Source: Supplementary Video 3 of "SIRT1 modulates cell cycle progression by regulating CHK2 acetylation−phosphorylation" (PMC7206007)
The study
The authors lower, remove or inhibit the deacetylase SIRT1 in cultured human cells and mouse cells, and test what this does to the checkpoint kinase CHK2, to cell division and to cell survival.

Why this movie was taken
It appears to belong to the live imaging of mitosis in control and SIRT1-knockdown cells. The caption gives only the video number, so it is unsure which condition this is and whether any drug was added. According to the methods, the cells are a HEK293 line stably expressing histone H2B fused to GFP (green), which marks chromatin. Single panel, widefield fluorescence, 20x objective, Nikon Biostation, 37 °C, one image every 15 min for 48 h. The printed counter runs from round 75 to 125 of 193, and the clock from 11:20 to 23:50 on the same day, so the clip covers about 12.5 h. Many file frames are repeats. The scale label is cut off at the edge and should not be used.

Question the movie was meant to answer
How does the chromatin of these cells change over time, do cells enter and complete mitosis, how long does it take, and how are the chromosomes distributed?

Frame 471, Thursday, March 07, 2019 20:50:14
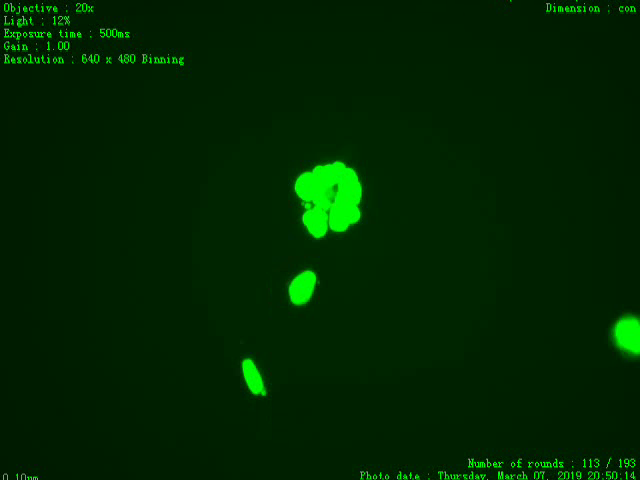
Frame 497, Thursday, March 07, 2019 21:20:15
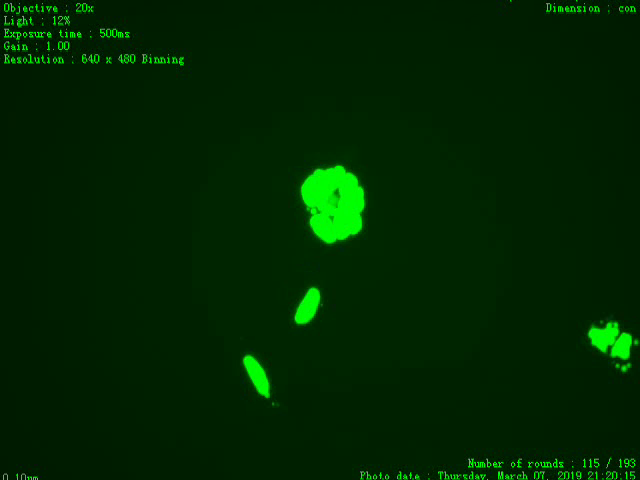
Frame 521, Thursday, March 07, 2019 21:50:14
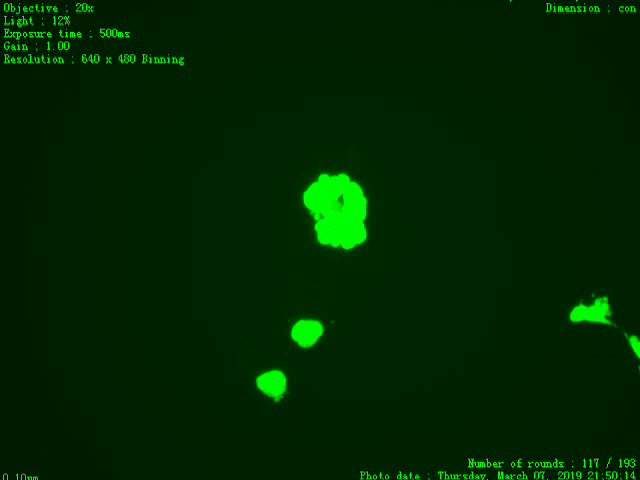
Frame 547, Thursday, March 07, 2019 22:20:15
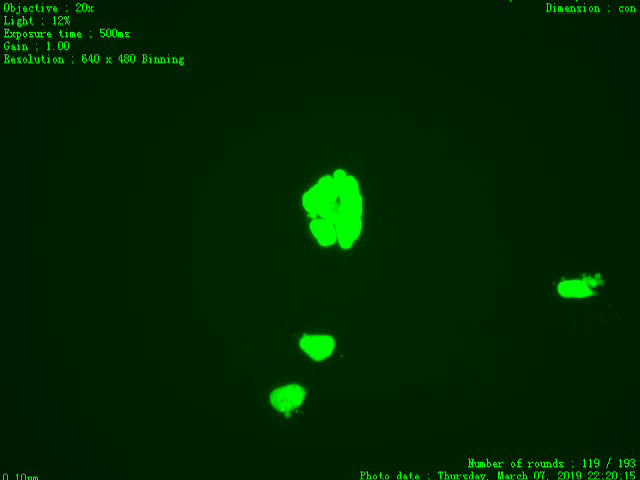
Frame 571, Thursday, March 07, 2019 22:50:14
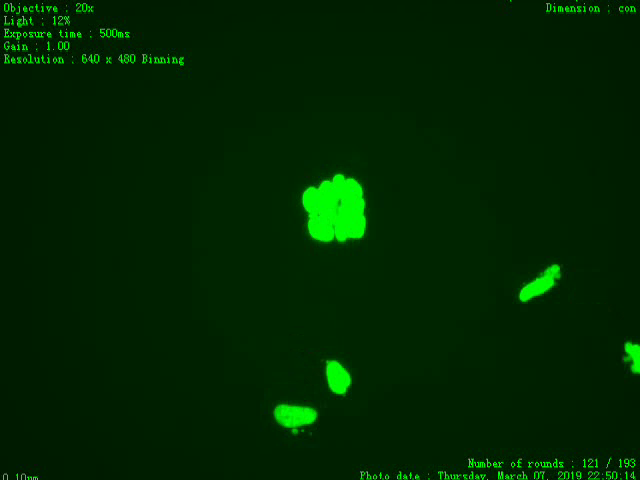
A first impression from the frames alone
Chromatin may be torn apart after mitotic exit, by daughter-cell traction rather than by anaphase. Seen: at 21:20 the chromatin is already in focus as adjacent angular masses and small pieces. By 21:50 the spacing of the two main masses has more than doubled, and tapered tails point toward each other. By 22:20 only a very faint interrupted trace remains. Established: anaphase spindles usually separate chromosomes within minutes and before respreading, while cytokinesis or crawling can stretch unresolved DNA later. Inference: the cell may have left mitosis with poorly separated chromatin, and furrowing or opposed crawling then pulled it into two parts (a 'cut'-like or cytofission-like split). The first pair also moved much farther apart well after segregation, with specks in between, so late traction may be shared. At 30-minute sampling, an ordinary anaphase bridge seen late is a strong alternative.

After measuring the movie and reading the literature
Late-stretched chromatin strand after a faulty division
One dividing cell at the edge of the picture shows two almost touching chromatin masses that are more than twice as far apart half an hour later with thin tails between them, but the movie is too sparse to say whether an ordinary faulty division or a later pull by the daughter cells separated them.

The test that matters most cannot be run: no spindle, envelope or membrane is labelled and nothing was imaged between 20:50 and 21:20. A second test came out against my first reading. I had argued that the two masses were already a normal distance apart at 21:20, because their centroids lie 21-22 px apart, close to the 22.7-29.9 px of the other three pairs at first sight. Measured at their edges, however, they are only 2.2 px apart, while the other 3 of 3 pairs have gaps of 12.1-14.1 px, and the valley between them is much shallower (0.78 against 0.06-0.18). That argument is withdrawn.

What is seen, in one cell: a round blurred mass at 20:50; two nearly touching angular masses with small pieces at 21:20; at 21:50 the masses at least 54 px apart, with facing tails and an interrupted trace. The 22:20 trace is not secure, because it sits near compression residue and the second mass is out of view. Small bodies accompany both masses at 23:50.

The observation is therefore confirmed, and much of the separation came after 21:20. Whether that was after mitotic exit, and by traction, cannot be told. Sharp focus does not settle it, since Video 2's ordinary anaphase plates are as sharp. A narrow gap does not either, because Video 2's daughters separate cleanly and then come close again, from 14.9 to 7.3 px. The first pair of this movie separated with a 13.6 px gap and still drew out specks while parting from 30 to 187 px in 2 h, later returning to 37 px. I still favour a missed faulty anaphase followed by ordinary furrowing and crawling that stretched leftover chromatin, at about 60%. A cut-like split of poorly segregated chromatin is a real minority reading.

The paper links Video 3 to lagging chromosomes through the Fig. S4D legend. Figures 4, 5 and 6 do not show this sequence, and the S4 images could not be opened. Nothing read there discusses stretching or tearing. In the literature, PMC7347108 shows bridges that lengthen as daughters migrate and break by actomyosin force, and PMC2851613 follows bridges into micronuclei in H2B-GFP cells. The kind of event is known. This is one truncated, saturated cell, with no count that could link it to SIRT1. Images every 1-2 min with spindle and envelope markers would decide.

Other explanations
1. Chromatin left poorly segregated at mitotic exit, then parted by furrow or traction (cut-like or cytofission-like), about 20%. For: nearly touching irregular masses at 21:20 (gap 2.2 px, saddle 0.78), at least 2.5-fold later distance, tails. Against: two distinct masses already exist at 21:20; only a thin trace is stretched; re-approach after anaphase occurs in Video 2; sharp focus is not proof of exit, since Video 2's anaphase plates are as sharp (2.1-2.3 px against 2.25 px).
2. Multipolar or fragmented mitosis with extra groups becoming micronuclei, about 15%; may coexist with either. For: several pieces at 21:20 and small bodies at 23:50. Against: two main masses dominate; saturation and field edge prevent counting.
3. Cell death with fragmentation, about 4%. For: rounded pieces. Against: masses stay mobile for 2.5 h.
4. Codec, saturation or edge artefact, about 1% for the 21:20 and 21:50 shapes; likely for the 22:20 trace.

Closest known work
PMC7347108 (opened, passages), the nearest: chromosome bridges mostly outlast mitosis, lengthen as daughters migrate, and break in interphase by actomyosin force. Same: chromatin strand stretched by parting daughters. Differs: median life about 10 h and GFP-BAF; here the H2B trace is interrupted within 30-60 min, which need not be breakage.
PMC2851613 (opened, passages): HeLa H2B-GFP time lapse under replication stress; micronuclei from bridges and lagging chromatids. Same outcome, other cause.
PMC4718638 (opened, passages): bridges rarely break in anaphase and persist into early G1.
PMC3343085 (not opened; opening): telomere dysfunction with cytokinesis failure.
Left as new: at most one SIRT1-study cell with nearly touching masses before a late split, untested.

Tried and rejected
Centroid distance as proof of normal spindle separation: withdrawn, because the edge gap and saddle came out the other way. Edge sharpness as a clock for respreading: rejected, a Video 2 anaphase is as sharp. The 22:20 trace as a lasting bridge: rejected. Integrated H2B shares: impossible with saturation and truncation. Top-hat count of small objects: also fires on edges in control nuclei, not used. Searches for cut or cytofission in human cells gave no direct match; weak evidence. Saddle test on Video 1's last frame did not return a pair, so it is not used.

